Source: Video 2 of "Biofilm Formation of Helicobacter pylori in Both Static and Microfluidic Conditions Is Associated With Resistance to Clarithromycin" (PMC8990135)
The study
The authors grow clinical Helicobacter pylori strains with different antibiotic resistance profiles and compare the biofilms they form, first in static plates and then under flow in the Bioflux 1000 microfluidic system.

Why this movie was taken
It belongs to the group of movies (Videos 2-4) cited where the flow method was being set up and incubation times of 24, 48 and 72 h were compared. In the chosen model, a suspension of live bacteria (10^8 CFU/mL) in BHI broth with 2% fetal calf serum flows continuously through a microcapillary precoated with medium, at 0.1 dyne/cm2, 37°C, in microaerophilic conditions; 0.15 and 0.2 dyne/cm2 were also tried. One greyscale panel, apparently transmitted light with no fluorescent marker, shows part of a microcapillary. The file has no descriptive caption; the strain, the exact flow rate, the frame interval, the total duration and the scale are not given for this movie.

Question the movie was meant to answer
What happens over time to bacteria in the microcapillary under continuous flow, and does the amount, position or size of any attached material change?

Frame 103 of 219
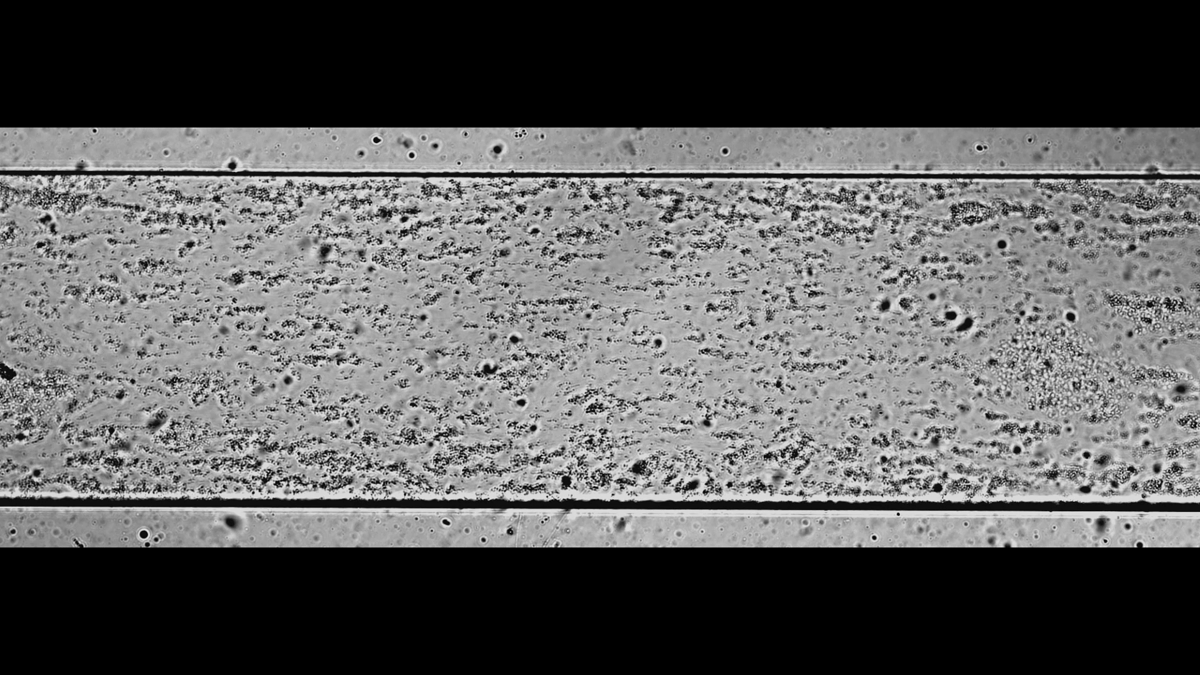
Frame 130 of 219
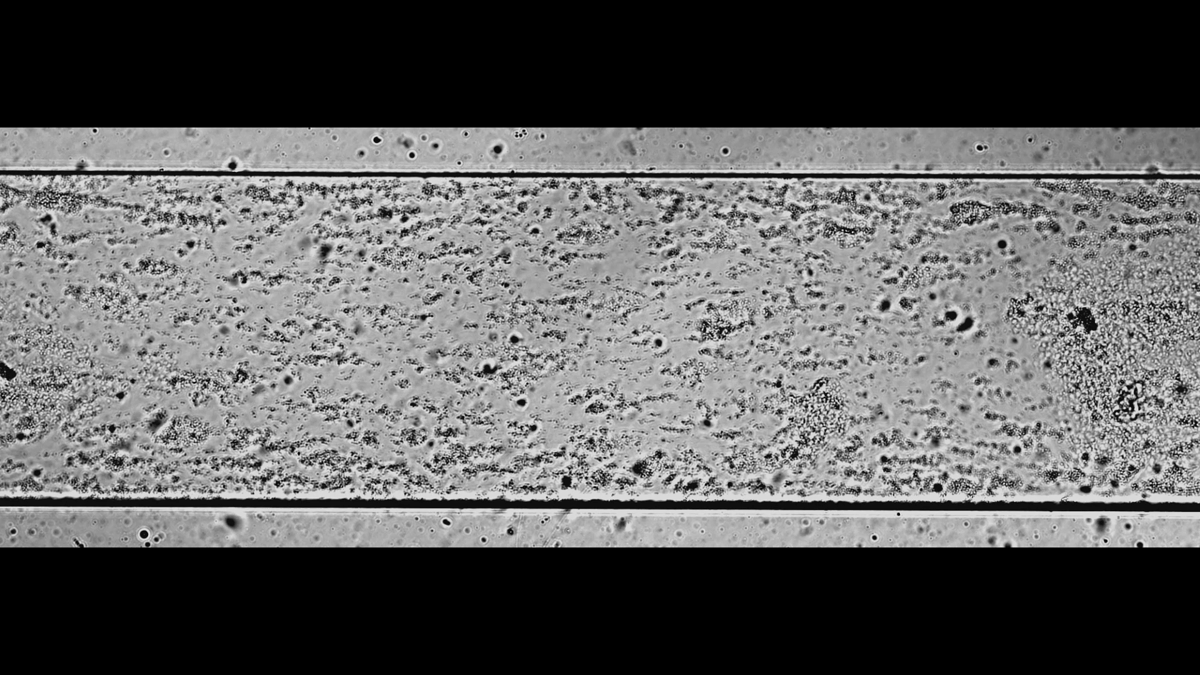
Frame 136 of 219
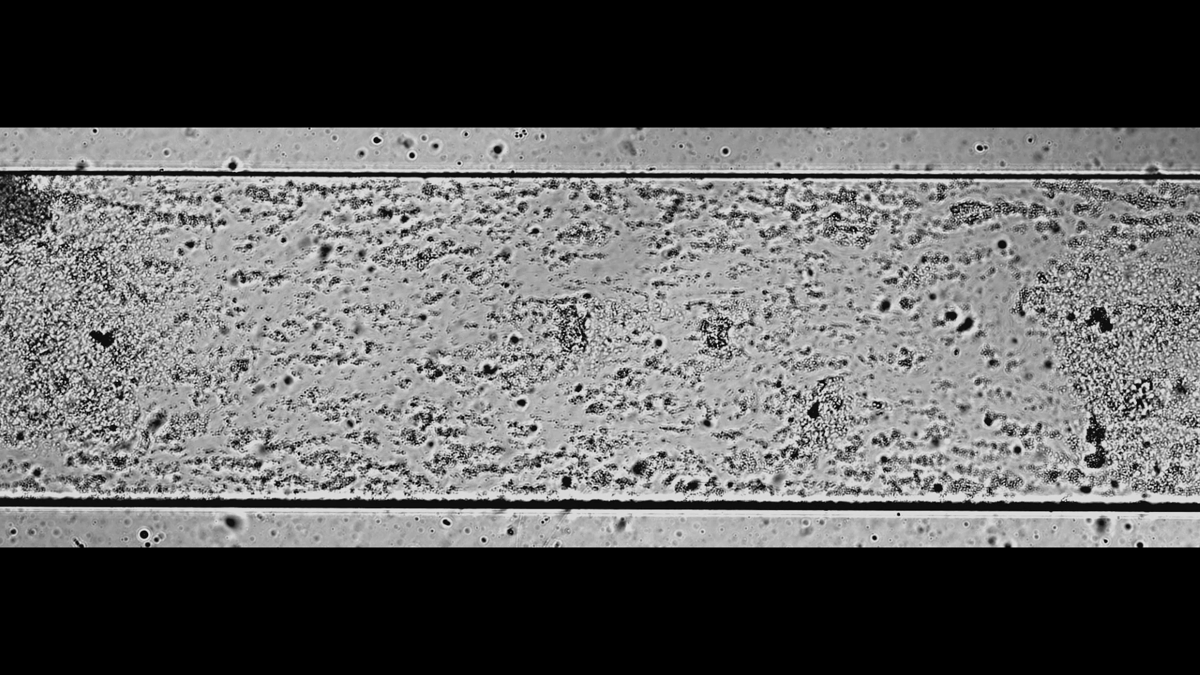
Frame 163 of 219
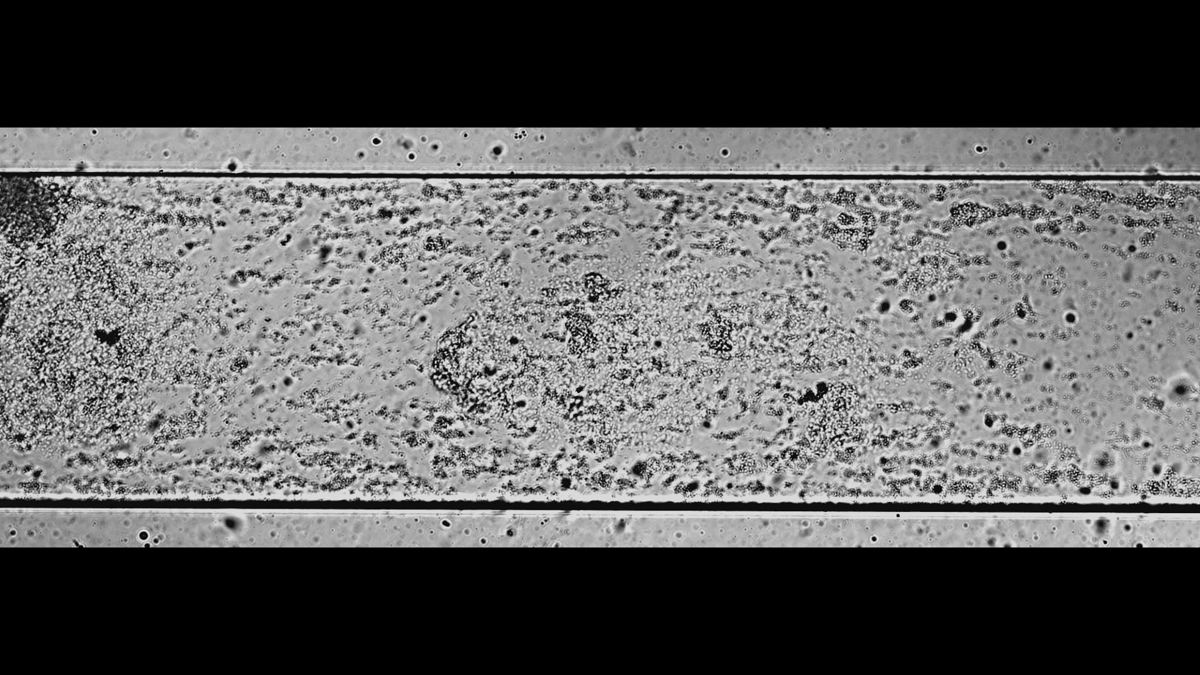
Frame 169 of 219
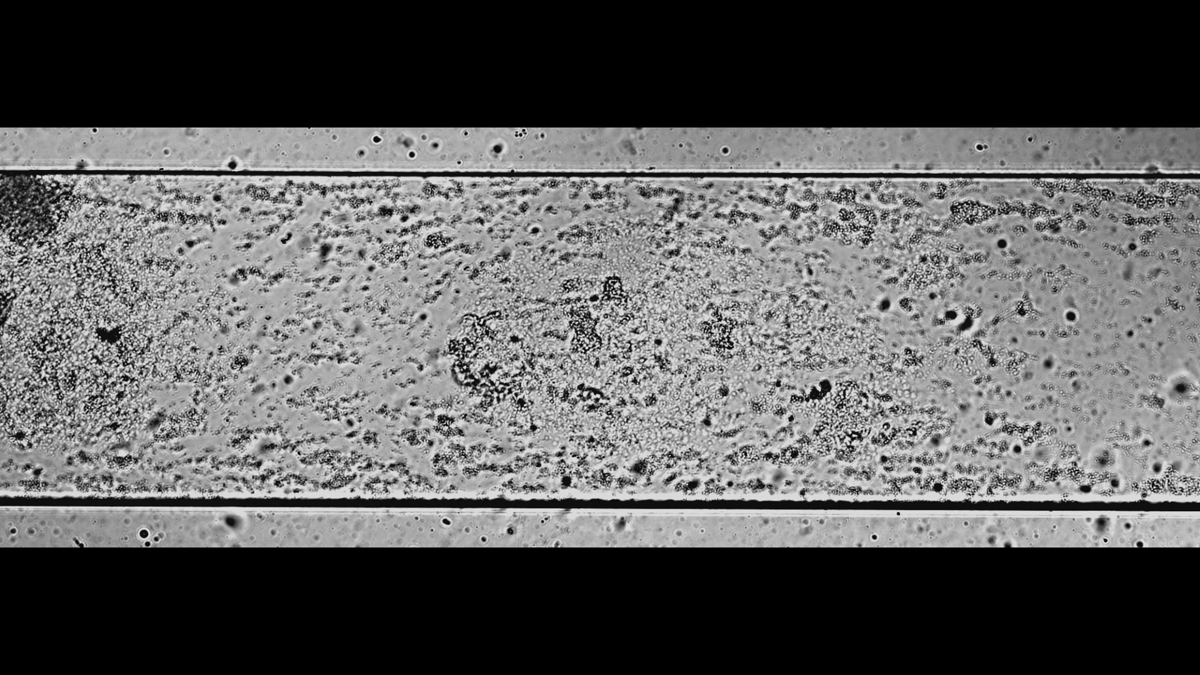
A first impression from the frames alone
The first mat creeps, slows, then jumps forward just before it detaches. By eye on the contact sheets, both embedded aggregates advance by modest steps from frame 112 to 142, one of them by clearly shrinking steps, and both then advance much farther between frames 142 and 149. The mat is gone by frame 155. Slow creep that accelerates before failure is the known behaviour of a viscoelastic material undergoing creep rupture. Inference: the mat probably failed by progressive loss of its own bonds under steady drag, so detachment might be predictable from creep speed.

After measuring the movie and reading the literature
Sliding bacterial mat speeds up before leaving view
One sheet of stomach bacteria in a tiny flow channel slid slowly, almost stalled, then sped up before leaving the view, but elsewhere in the same movies a clump sped up and then stuck again, and later vanished without speeding up.

Does a sheet of Helicobacter pylori in a flow channel give warning before it goes? One sheet speeds up before leaving, but acceleration does not predict loss in these movies.

The strongest evidence against prediction is Video 4. Its large aggregate moves about 5, 21, 54 and 125 px per image, then sticks again at 4 and 2 px; much later it slows to 1.4 px and vanishes with nearly everything else. Acceleration is thus neither sufficient nor necessary.

The observation itself holds. The file shows 73 distinct images three times each. Patches in the mat slow from about 8 to 3 px per image, then move 11 and 20 px. The lower aggregate slows steadily to 1.8 px, then moves 14.9 and 20.8; the upper one is irregular, then moves 8.1, 11.2 and 18.5. The jump is two steps, most of the mat is gone by frame 151, and it exits through the right border, so detachment is inferred.

Stage drift is excluded and a channel-wide surge is unlikely: streaks do not shift and other mats stay near 1 px per image. Flow was not recorded.

The cause is untested. In its last step the mat moves nearly as a block, and before that it was compacting, which favours loss of grip on the wall over internal stretching; yet a pinned tail is left behind. The load was not constant, since aggregates and new mat kept arriving. A hidden collision remains possible, although the mat was slowest just after the arrival at 136.

Across Videos 2-4, of 8 tracked bodies later lost from view, 2 show a large rise in speed first: this mat, and roughly the Video 3 upstream mat (about 41, 62, 113, 375 px, weak matches). Four are small or ambiguous, including the first Video 3 mat, where some patches rise from 1-2 to 5-10 px on weak matches, and the Video 3 aggregate, which shifts as a mat reaches it. Two show none.

The source paper describes detachment, collision and adhesive failure here, without kinetics found; its flow figures 3 and 4 are end points. The nearest opened paper shows slow-then-fast creep before failure in bacterial streamers. What is left is one well-tracked mat of that known kind, equally readable as intermittent slip.

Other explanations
(1) Internal (cohesive) creep rupture under constant load, about 15%. For: slow, slower, then accelerating curve, as in streamers (PMC4997318), and a tail left behind. Against: near-block motion at the end; load not constant (aggregates appear at 109, 112, 136 and the mat spreads).
(2) Load step or collision, seen or off-screen, about 22%. For: authors describe such collisions; a mat arrives upstream and an aggregate joins this mat between 133 and 136; the Video 3 aggregate is displaced when a mat reaches it. Against: this mat was slowest in the two intervals after the arrival (2.7, 3.0 px).
(3) Channel-wide flow surge, about 9%. For: flow is not recorded; the upstream mat moves slightly more at 142->145 (0.95 px) and the mass clearance at 169->172 shows channel-wide events occur. Against: other mats do not accelerate at 142-148, though firmly bound material would not report a surge.
(4) Unequal image intervals, about 4%. Against: other creeping objects keep their pace. 73 images would fit hourly imaging for 72 h and 25 in Video 1 for 24 h (inference).

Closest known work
Nearest opened: PMC4997318. Bacterial streamers in steady creeping flow, tracked with beads, deform fast, then slowly, then accelerate to localised failure. Same: the three-stage curve. Differs: suspended filaments from preformed flocs, minutes, other species, cohesive necking. Left as new: the same kind of curve in one wall-attached H. pylori mat that moves largely as a block.
PMC8990135 (source, opened): same movie; detachment, collision and adhesive failure in words, no kinetics.
Not opened, openings only: PMC9544383, PMC5896950, PMC8352988 (models of biofilm deformation, detachment or migration in flow); PMC6637047 (S. aureus microcolonies break off and move downstream). The search for H. pylori flow detachment showed the source paper as the only flow study.

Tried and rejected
Stage drift (under about 1 px). Repeated frames (one image in three used). Wall-strip registration failed, replaced by a fixed particle. Texture-edge tracking was defeated by fixed particles. Narrow-search tracking of the Video 3 upstream mat failed, replaced by wide-search templates. Isolated vectors along the upper wall in a check are false matches. A fall of the fixed-particle match from 0.94 to 0.80 at frame 148 does not explain a 20 px displacement. My first statement that the first Video 3 mat shows no acceleration was too strong; a wider search gives a small, weakly matched rise. My first report also omitted the Video 4 acceleration and re-arrest already in a check.

